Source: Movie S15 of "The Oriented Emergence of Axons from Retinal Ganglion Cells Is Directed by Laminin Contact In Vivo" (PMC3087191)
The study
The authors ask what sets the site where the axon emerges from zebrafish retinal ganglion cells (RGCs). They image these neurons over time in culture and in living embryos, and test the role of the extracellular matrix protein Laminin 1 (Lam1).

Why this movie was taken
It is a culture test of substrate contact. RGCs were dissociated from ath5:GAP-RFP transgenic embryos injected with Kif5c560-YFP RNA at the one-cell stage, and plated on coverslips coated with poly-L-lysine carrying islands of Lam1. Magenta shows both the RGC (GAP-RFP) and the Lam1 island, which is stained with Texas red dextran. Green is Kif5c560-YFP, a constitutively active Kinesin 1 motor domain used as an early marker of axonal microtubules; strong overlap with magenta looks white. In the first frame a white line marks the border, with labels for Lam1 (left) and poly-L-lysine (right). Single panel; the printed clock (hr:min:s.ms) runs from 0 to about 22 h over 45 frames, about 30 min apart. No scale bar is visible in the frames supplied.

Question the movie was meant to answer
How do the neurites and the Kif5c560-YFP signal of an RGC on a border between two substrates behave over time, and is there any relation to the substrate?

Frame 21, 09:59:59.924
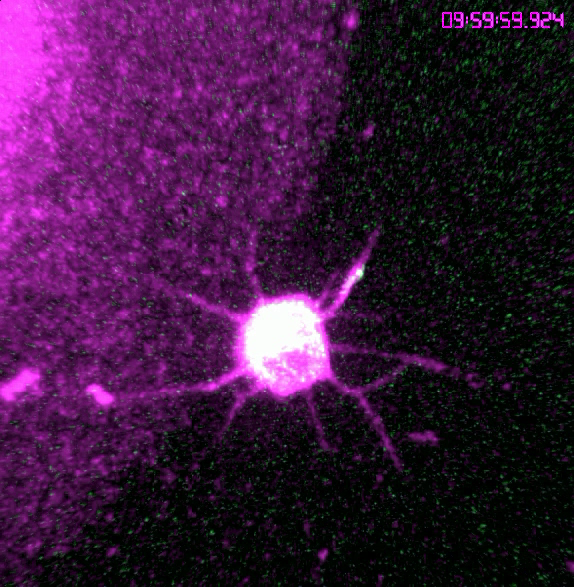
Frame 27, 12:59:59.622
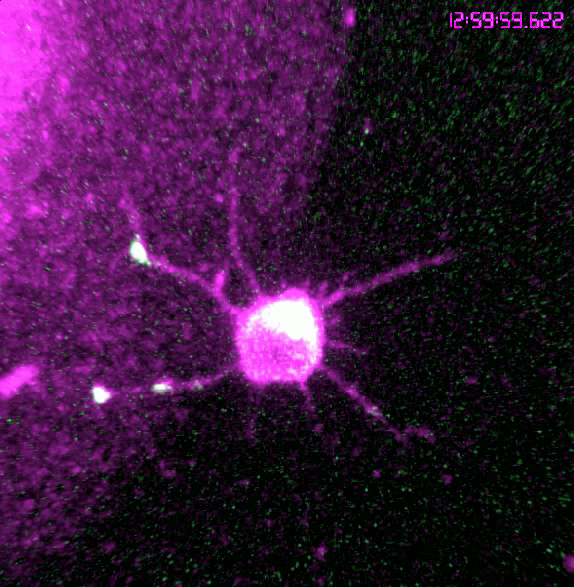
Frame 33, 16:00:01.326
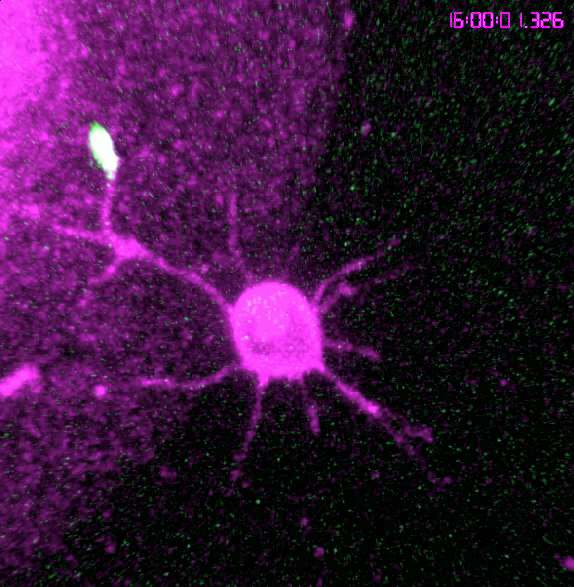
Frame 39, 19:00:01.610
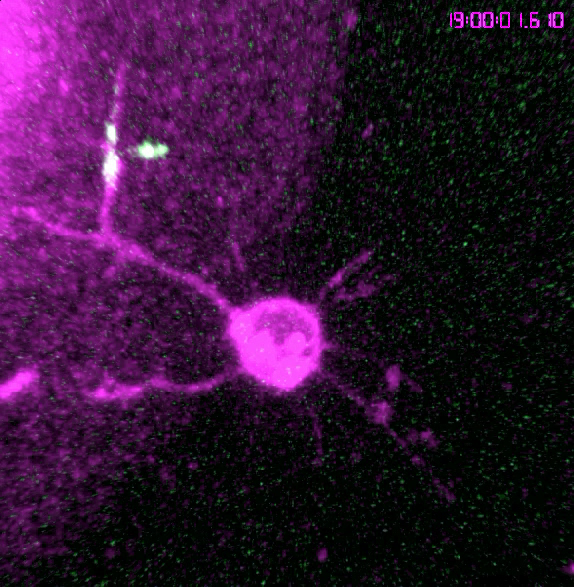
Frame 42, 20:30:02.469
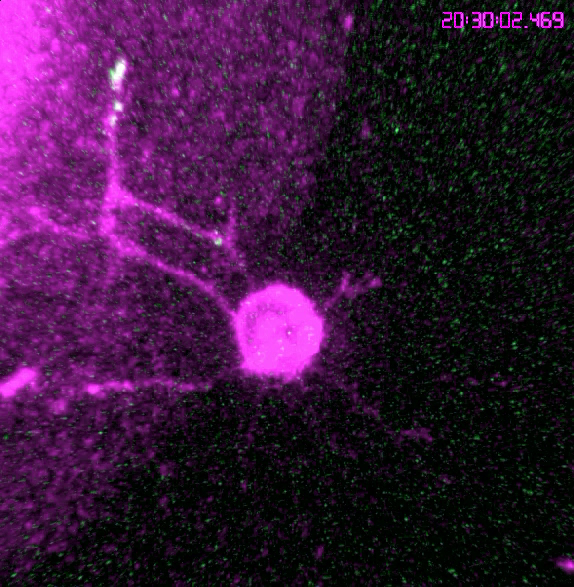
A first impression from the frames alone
Soma empties of kinesin-1 almost completely within about an hour after hours of slow decline. Seen: at 14-14.5 h the soma still holds nearly all visible Kif5c560-YFP. At 15 h only a Lam1-facing remnant is left, by 15.5 h the soma is nearly empty, and at 16 h the motor is packed in one neurite's swollen end. Inference: the slow leak followed by sudden near-complete export looks like a threshold or positive-feedback switch (one neurite becomes a sink) rather than gradual competition. A global loss of motor retention in the soma is an alternative, because at 15 h motor is in several neurites before one takes it all. Saturation and possible motor loss limit the mass balance.

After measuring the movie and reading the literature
Motor leaves the cell body in an hour
In one cultured zebrafish retinal neuron a fluorescent kinesin motor fragment left the cell body within about an hour as a laminin-touching branch became the axon, but in three of three comparison cells a similar emptying was followed by refilling, so sudden emptying by itself is no sign of a one-way switch.

What could not be tested comes first. Frames are 30 min apart, the green is saturated and gamma-adjusted, and no microtubule marker is present. The kinetics, the mechanism and any role of laminin in the final retention are therefore untested.

A truncated, always-active kinesin-1 walks out along microtubules and gathers in neurites that hold it, an early sign of the future axon. In this retinal ganglion cell on a laminin/poly-L-lysine border, the first reader saw the soma lose nearly all motor within an hour and proposed a threshold switch.

The event is real in this one cell. Corrected soma signal fell from 557 at 14.5 h to 281 and then 72 at 15.5 h, where the earlier slow decline predicts 549. The step survives three gamma mappings, with soma RFP and sharpness flat. Neurites gained 315 while the soma lost 485. A third of the loss is thus unmatched, and total fluorescence declines throughout, perhaps through bleaching or turnover.

The run-up was not a simple leak. At 12.5 h neurites held 23% of detected signal; by 14 h they held none and the soma had partly refilled. At 15 h two laminin-side neurites held equal amounts and one on poly-L-lysine a little. At 16 h one swelling held all detected neurite signal, and half an hour later it was split within the same branched process.

The sister movies provide the test. If emptying were itself the commitment, it should not reverse. In 3 of 3 comparison cells it did. In the multi-bead movie the soma went 273, 30, 5, then 186, with neurite signal rising and vanishing in opposition. In S1 panel A it went 68, 6, 130. In S1 panel B it fell from 230 to 40 over four frames and rose to 171. Against this reading, the main cell's own full emptying never reversed (0 of 1), and its earlier reversed excursion was only partial. The last emptyings in S1A and S1B also persisted. So abrupt export is ordinary shuttling in these cultured cells, and what differs at the end is that the motor does not return. A feedback acting on that retention is possible and untested.

The paper prints this event in Fig 7C, reversible emptying in Fig 7B and the oscillate-then-stabilise model in Fig 8, without measuring the soma. Hippocampal studies report the same shuttling and candidate drivers. A marker-dose explanation fits three cells but S1A goes against it. Observation confirmed, switch unsupported, interest low.

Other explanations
1. One-way threshold or positive-feedback switch that empties the soma (first reader). For: 87% loss in 1 h, no refilling, ends in one process. Against: comparable emptying refills in 3 of 3 sister cells; at 15 h two Lam1-side neurites held equal amounts. A feedback acting later, on retention in the chosen neurite, is untested and not excluded. Probability 0.08.
2. Permanent global loss of soma retention. For: motor in three processes at 15 h, one on the poly-L-lysine side. Against: somas refill in 3 of 3 sister cells; a transient release is not separable from shuttling at this sampling. Probability 0.04.
3. Bleaching or turnover. For: total detected signal falls from 1312 to 99 and 35% of the soma loss is unmatched. Against: the step is about 18 residual SDs off the trend and coincides with a neurite gain of 315. It may explain the slow decline, not the step. Probability 0.02.
4. Display, focus or saturation artefact. For: saturation, and brightness, contrast and gamma adjusted by the authors, make the magnitude uncertain. Against: three gamma maps, an area measure, flat RFP and sharpness. Probability 0.01 for the step itself.

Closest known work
Nearest: PMC3087191 (opened; source): same cell and event in Fig 7C, and reversible emptying in Fig 7B. PMC4805541 (opened at passages): the same CA-KIF5C motor switches between neurites 'via the cell body' over many hours until most localises to the axon, coupled to actin waves; same behaviour in hippocampal neurons, no laminin border. PMC4893161 (opened at passages): K560-Halo moves among Stage 2 neurites with sharp peaks, quantified as percent of total in neurites; the passages read do not quantify soma loss. PMC9635826 (opened at passages): constitutively active Kinesin-1 alternates between neurites and retrograde microtubule flow excludes it from most; a neurite-side mechanism, tested with stiffness gradients on laminin-coated gels. Jacobson et al. 2006 (original report) not opened, known from citations in checks. LEFT AS NEW: only the numbers (87% soma loss in 1 h; refilling in 3 of 3 sister cells), no new phenomenon.

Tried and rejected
Raw green as motor readout: rejected, magenta display carries a green floor. First floor script failed on empty bins. First S1B neurite measure carried a constant of about 225 from non-cell pixels; replaced in a check. First mmc14.mov neurite measure used too small a radius and read only 8 at frame 33 although a bright tip is visible; a wider, bead-subtracted measure reads 141. That wider measure also picks up the compact aggregate near the soma in three frames (about 30-40 units). Single exponential across the drop: rejected. Mass conservation: not demonstrated (65%). Dose-threshold idea: went against S1A.

